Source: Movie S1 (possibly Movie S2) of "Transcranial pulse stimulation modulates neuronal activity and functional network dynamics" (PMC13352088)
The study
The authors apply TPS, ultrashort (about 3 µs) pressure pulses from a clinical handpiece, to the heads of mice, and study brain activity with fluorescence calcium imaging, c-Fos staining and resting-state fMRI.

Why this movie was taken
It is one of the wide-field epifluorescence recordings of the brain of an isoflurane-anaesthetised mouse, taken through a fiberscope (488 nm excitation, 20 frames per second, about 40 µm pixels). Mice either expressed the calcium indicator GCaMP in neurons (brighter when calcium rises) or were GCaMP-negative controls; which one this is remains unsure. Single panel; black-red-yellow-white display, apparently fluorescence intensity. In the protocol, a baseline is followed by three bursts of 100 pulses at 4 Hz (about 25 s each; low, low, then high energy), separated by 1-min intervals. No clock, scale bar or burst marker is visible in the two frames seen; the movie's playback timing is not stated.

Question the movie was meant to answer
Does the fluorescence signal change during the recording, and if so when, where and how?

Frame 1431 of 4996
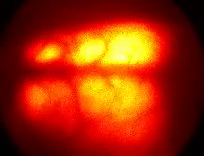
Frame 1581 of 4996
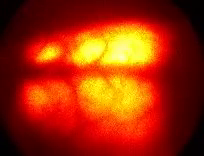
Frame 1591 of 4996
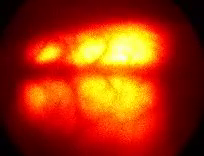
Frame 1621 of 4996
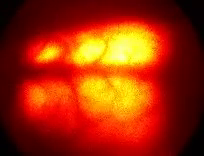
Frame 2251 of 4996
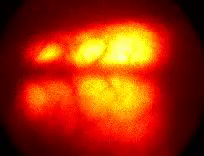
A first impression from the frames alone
Bursts may fall inside the putative low-energy trains and be missing from the gaps between them. Seen: logged transients occur at about 60–63, 69, 73 and 80 s, then none until 120 s; at 120 and 137 s, then none until 181 s. If trains of 25 s start every 60 s, every event between 60 and 180 s lies within a train and both 35 s gaps are empty, although the presumed baseline had three events in one minute. Inference: pulses or their sound could trigger bursts, with a quieter period following each train. There are fewer events in the second low-energy train than in the first, which could be habituation or chance. Counts are tiny, pulse times are unknown, and part of the quiet stretch was compared only every 5 s or so.

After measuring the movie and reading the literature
Weak pulse trains start with a brain-wide flash
In this anaesthetised mouse every brief brain-wide calcium flash between 60 and 180 s falls inside a low-energy pulse train, but the silent gaps do not recur in two other recordings; what recurs, in 6 of 6 weak trains from probably two mice, is a rise within about 1.5 s of the nominal train start.

Two limits come first: the pulses were not logged in anything available, and only every ninth frame could be read. Train times are the nominal windows in Methods.

A cortex under isoflurane is mostly quiet, punctuated by short bursts over both hemispheres. The first reader noticed that between 60 and 180 s every burst fell inside a weak pulse train. That holds: five bursts in 50 s of trains, none in 70 s of gaps, three in a minute of baseline. The largest gap excursion is 1.9 SD, and inserted 6% bursts were always found, though 3% ones were mostly missed. The paper's raw trace, which matches this movie, is also flat there. Chance gives about 0.03, for a pattern chosen after looking.

The gap silence does not generalise. Two further GCaMP-positive recordings, one probably of the same mouse, have seven and six gap bursts, and bursts follow the high-energy train in the main movie. A quiet period after each train is not supported.

What repeats is narrower: the signal rises within about 1.5 s of the start in six of six weak trains, above 5 SD in five. Corrected for choice of window and timing, pooled p is 2e-5, and 0.0026 without the main movie. The GCaMP-negative movie is flat at both times. Against this, the two other movies alone reach only 0.07 and 0.06; an earlier peak-based test gave 0.004, 0.051 and 0.118; windows of 3.6 s lose the effect outside the main movie; and at high energy one of three trains shows no early rise. Probably two mice contribute.

After the start, bursts in the weak trains come about as often as in baseline (13 in six trains, 5.5 against 5.3 per minute). The excess is thus the start itself. In the main movie these bursts have the map of spontaneous ones.

The best account is that a train's start tips a burst-prone cortex into one of its usual bursts. Sounds do this in isoflurane-anaesthetised mice (PMC3504086), and ultrasound excites mouse cortex through hearing (PMC10690554). No control here separates sound, touch and pressure, so the cause is untested.

The authors do say that calcium transients occur at clinically relevant energy, and plot these peaks in Fig. 1C; I found no account of their timing at train start. What remains new is small: a known kind of triggered burst, at the start of TPS trains. Logged, randomised trains in deafened and hearing mice would decide.

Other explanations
1. Chance grouping of spontaneous bursts. FOR: few events; without main, 13 of 26 lie in trains, p=0.25; single-movie onset tests are weak. AGAINST: coincidence at both starts in three movies (corrected p=2e-5). Probability: empty gaps 0.65; onset rises 0.15.
2. Direct mechanical activation (authors' view). FOR: pulses cover the brain; high energy gives a much larger rise. AGAINST: low-energy onset bursts look like baseline bursts (r=0.93-0.95 in main; not mapped in the other movies). Not separable from sound or touch here. About 0.3.
3. Movement or optical artefact at handpiece start. FOR: the GCaMP-negative movie has unexplained spikes at 6, 40, 46, 95 and 204 s; the dim surround also brightens in main. AGAINST: flat at 60 and 120 s; sub-pixel shifts; burst-like map. About 0.05.
4. Quiet period after each train. FOR: both main gaps empty; baseline sags after train one; pooled gap rate is 3.7 per min against 5.3 in baseline. AGAINST: events at 215, 219 and 227 s after the high-energy train; gaps occupied in supplement-4 and -5 and in other acquisitions of Fig. 1D. About 0.1.
5. Habituation in the second train. FOR: 5 SD events in first versus second low train: main 4/1, supplement-4 6/3, supplement-5 3/1. AGAINST: no logs, tiny counts, baseline drift of rate not separated. About 0.2.

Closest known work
Nearest: PMC3504086 (opened, passages): in mice under deep isoflurane, sounds evoke bursts in visual cortex, about 200 ms latency, depth profiles like spontaneous bursts. Same: stimulus-triggered bursts resembling spontaneous ones. Differs: electrodes, sound, no TPS.
PMC10690554 (opened, passages): ultrasound gives brain-wide off-target calcium responses via hearing, reduced by deafening; high pressure gives spreading depolarization. Differs: awake mice, focused ultrasound.
PMC13258951 (opened, passages): sound raises burst rate in anaesthetised rats without longer bursts. Differs: EEG, music.
PMC2723106, PMC7835516, PMC11349898 (abstracts only): hypersensitivity to minor stimuli in burst suppression in pigs; calcium imaging of isoflurane bursts in rats; 40 kHz ultrasound responses resembling those to tones in mice.
Left as new: only that TPS trains have such an event at their start, with later in-train events at about the baseline rate.

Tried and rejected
Gap silence as a general effect: rejected (7 and 6 gap events in the other GCaMP+ movies). In-train excess over gaps: 18 of 31 pooled, p=0.048, but 13 of 26, p=0.25, without main. My earlier wording that trains evoke "little more" after the onset: withdrawn, since 13 further events occur in six trains. My earlier wording that the paper does not discuss low-energy transients: corrected. Aliased 4 Hz pulse line to time the pulses independently: no clear line in any train window, so that test failed. Single-movie onset significance after correction: 1 of 3 movies below 0.05. Onset at high energy: 2 of 3. Frame-by-frame detection could not be run on the decoded frames; Fig. 1C was read by eye instead.

